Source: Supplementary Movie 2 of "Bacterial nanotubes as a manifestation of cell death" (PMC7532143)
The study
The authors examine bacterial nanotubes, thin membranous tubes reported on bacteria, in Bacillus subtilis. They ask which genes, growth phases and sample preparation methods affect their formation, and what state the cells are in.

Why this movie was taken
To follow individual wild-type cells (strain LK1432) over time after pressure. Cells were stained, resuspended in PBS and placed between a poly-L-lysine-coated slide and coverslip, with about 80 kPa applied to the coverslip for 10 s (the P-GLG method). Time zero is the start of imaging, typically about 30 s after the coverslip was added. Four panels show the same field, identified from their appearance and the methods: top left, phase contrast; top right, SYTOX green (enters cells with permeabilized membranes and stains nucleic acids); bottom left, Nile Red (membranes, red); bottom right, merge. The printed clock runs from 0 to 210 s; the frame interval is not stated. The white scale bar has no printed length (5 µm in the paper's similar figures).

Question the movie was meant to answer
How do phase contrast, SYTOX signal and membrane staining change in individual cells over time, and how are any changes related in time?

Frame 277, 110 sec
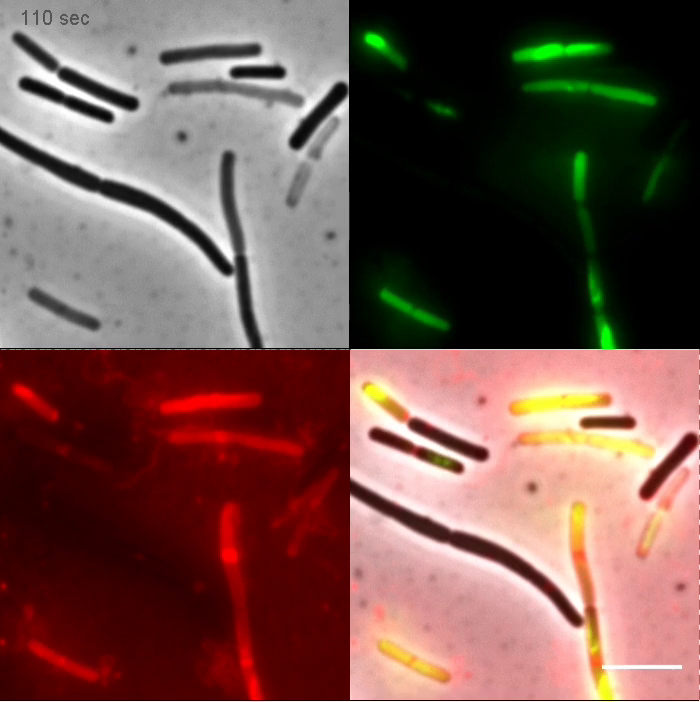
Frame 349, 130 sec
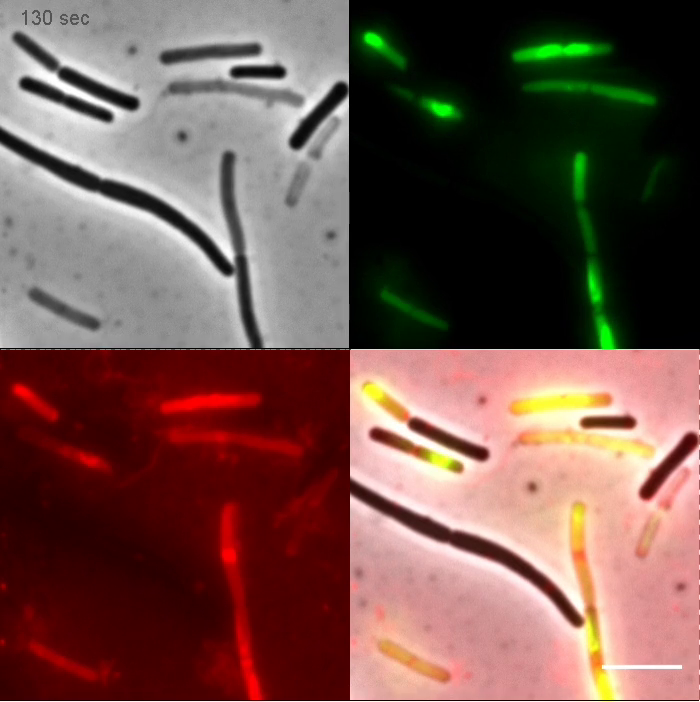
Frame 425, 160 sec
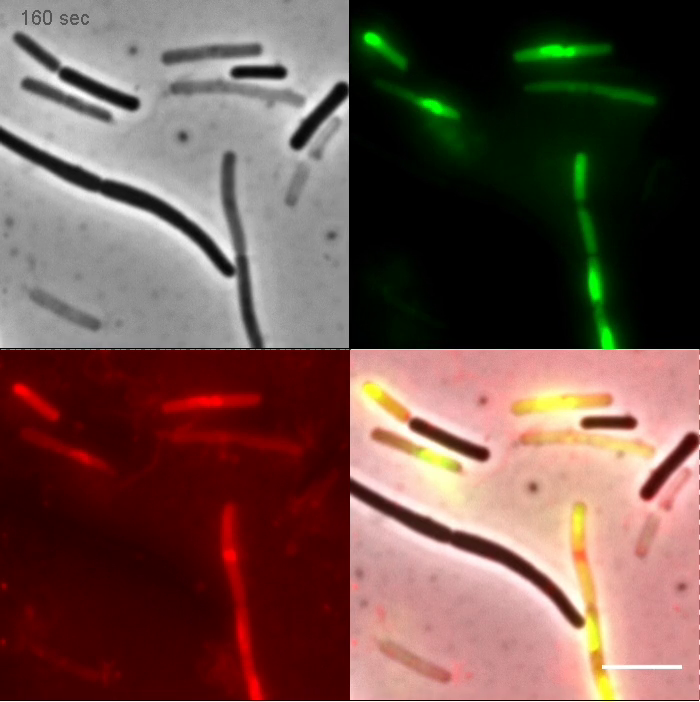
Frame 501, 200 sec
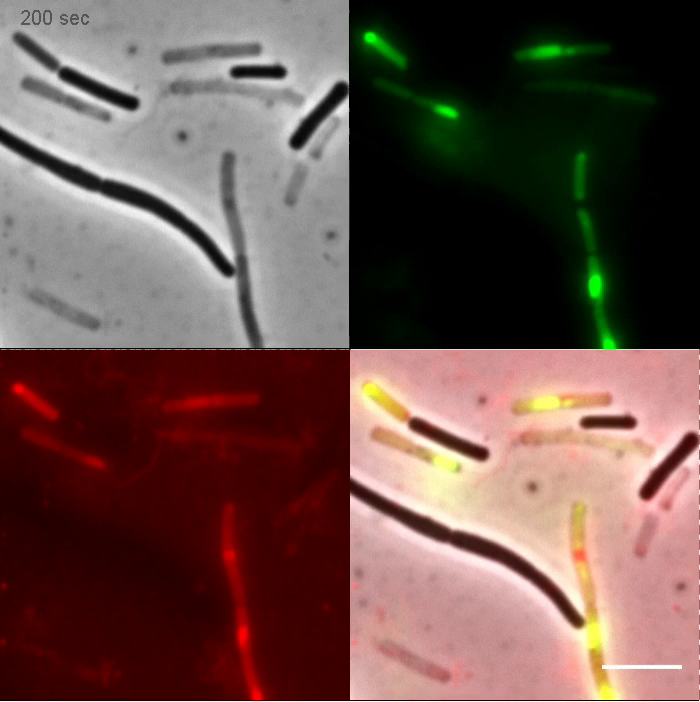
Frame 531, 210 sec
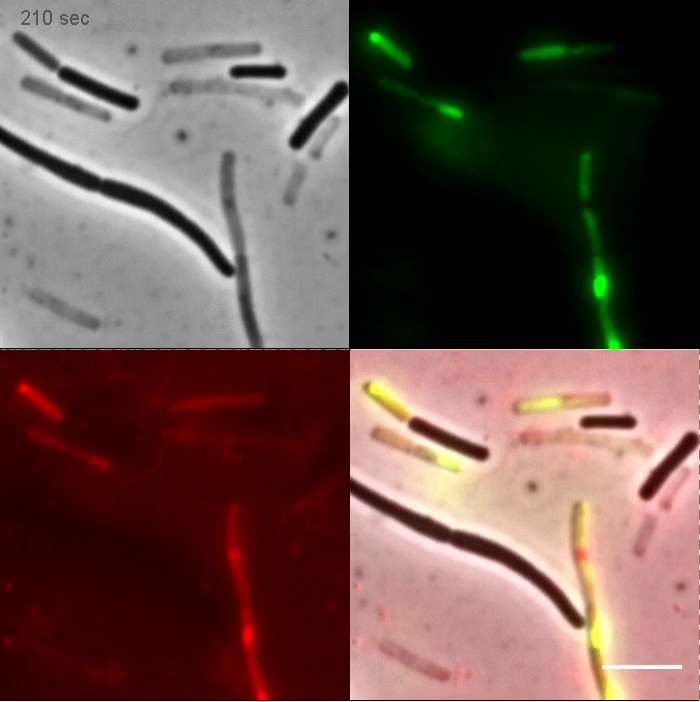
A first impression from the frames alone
Nucleic acid stretches into a strand, spills from the pole before most density is lost, then the mass reappears in sequence from the sister side of the septum to the leaking pole. Frames: at 130 s SYTOX is a bright mass in the first-hit cell. At 140 s it is a thin strand running to the free pole, with a spot and cloud outside, while both cells are still fairly dark. At 150 s signal is brightest in the sister near the septum, at 160 s in the first-hit cell, and by 180-200 s at the free pole with a thin tail behind. Knowledge: turgor can drive out contents, and a chromosome is a long polymer that can be pulled by flow. Inference: one nucleoid jetted out at 140 s, and the sister's chromosome was then pulled through an open or broken septum toward the same breach. This would be a flow-driven counterpart of DNA transfer between sister compartments. DNA redistribution within each cell, and fresh SYTOX staining of DNA that never moved, are alternatives.

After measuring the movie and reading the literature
Dying cell may drag its sister's DNA along
In one pair of joined Bacillus cells, after one burst at its tip and spilled stained material, a bright mass lying across the wall between the two slid to the leak within about 50 seconds and may have been the sister's chromosome.

This is one event. Of eight division sites in the movie with SYTOX on both sides, one shows a bright mass clearly crossing, one is ambiguous and six do not. The decisive tests (labelled sister loci, DNase, a septal marker, faster imaging) cannot be run on this file.

Two joined cells at the upper left die under the coverslip. The right-hand cell stains first, at 110 s, with a dark gap at the division site and faint staining in its sister. There is one real image per 10 s.

Between 130 and 140 s the free pole fails. The bright mass flattens into a ridge reaching the pole, and signal outside rises from 19,600 to 69,400 units. The paper marks this as 'DNA release, 140 sec'. Both cells are still nearly as dark in phase as before, so the spill comes ahead of most loss of content.

The paper does not describe what follows. In that same step, mid-sister signal halves, from 22 to 10, while its septal end rises from 49 to 62 and the septal gap fills; other cells show no matching change. At 150 s a bright mass lies across the septum. From 160 s it is in the right-hand cell, and by 190-210 s it sits near the leaking pole, about 40 px away. The sister keeps only an even glow.

That movement is seen. That the mass is the sister's chromosome is inferred, at about 60%. New staining does occur: mid-sister signal climbs again after 140 s. But staining alone does not explain the two losses or the steady movement. DNA of the right-hand cell pushed back and then returned remains possible. Saturated pixels prevent a test by total signal. The site may have been unfinished and not broken, and the force is untested.

The best contrast goes against generality. The chain's top cell also releases a cloud, at 70 s, yet its neighbour's signal stays in place. In the top cell one nucleoid shrinks toward the septum in two steps, but the other side does not gain, so I do not count it.

The nearest work opened is in sporulation, where a chromosome can be effluxed back through an unstable septal pore. DNA release from lysing cells is well known. What is left as new is a single possible example in lysing vegetative sisters, directed toward the breach. It is worth repeating at 1 s with labelled loci, not yet a result.

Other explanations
1. First-cell DNA pushed back across the site, then returned (about 20%). For: one nucleoid could stretch both ways, and the sister was only dimly stained. Against: it must move against the outflow, and explains the mid-sister loss at 130-140 s poorly.

2. Fresh staining of DNA that never crossed (about 12%). For: dye was still entering, and the sister re-brightens at 150-170 s. Against: two sister losses (mid-sister 130-140 s, septal side 150-160 s) and the steady peak movement.

3. Spilled DNA lying outside the cell (about 5%). Against: the ridge follows the cell's axis. It deviates from the phase midline by up to about 2.5 px, inside a half-width of about 5 px, so this is unlikely but not excluded.

4. Drift, gain change, display or spliced frames (below 3%). Against: checks.

Modifier, not exclusive (about even odds): the site was an unfinished ring, not a broken septum. For: closure never shown, both halves lose density together. Against: red band, SYTOX minimum and delayed sister staining, which show a partial barrier only.

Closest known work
Nearest: PMC13627676 (opened, passages). Sporulating B. subtilis with an unstable septal pore leaks cytoplasm between compartments, and in some spoIIIM mutant sporangia the whole chromosome is effluxed back into the mother cell (citing earlier work). Same: a chromosome passing backward through a septal opening. Differs: sporulation mutants, no outer breach, no lysis. Left as new: a possible single example in lysing vegetative sister cells, directed to the breached pole.

PMC7532143 (source; opened): same DNA release; no movement across the septum described.
PMC5589764 (opened, passages): dying B. subtilis with SYTOX-stained external DNA at 30 min steps; no sister-to-sister movement in the passages read.
PMC4834629 (opened, passages): explosive lysis and DNA release in P. aeruginosa; whole-cell bursting.
PMC4423119, PMC3646729 (not opened; search listing): active SpoIIIE DNA pumping across the sporulation septum.

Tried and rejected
Top cell as a second case: two nucleoids lie either side of a Nile Red band near x=213. The right one shortens toward the band in steps (130-140 and 170-180 s; right sum 8081 to 6420, and 5520 to 4052), but the left one also falls (8145 to 7164, then 5918 to 5792), the dip persists, and saturation is heavy. Not counted.
Vertical chain: at the site near s=108 in a check (152) no clear dip persists, but no mass crosses; masses on each side stay. Not a repeat.
Total-signal bookkeeping for a second nucleoid: rejected (clipping, ongoing staining, halo).
Nile Red as a test of septal rupture: rejected, repeats the SYTOX shape.
My first draft said the ridge lies within about 1.3 px of the midline; a check shows up to about 2.5 px, corrected here.
Movies 1 and 3: no green signal.

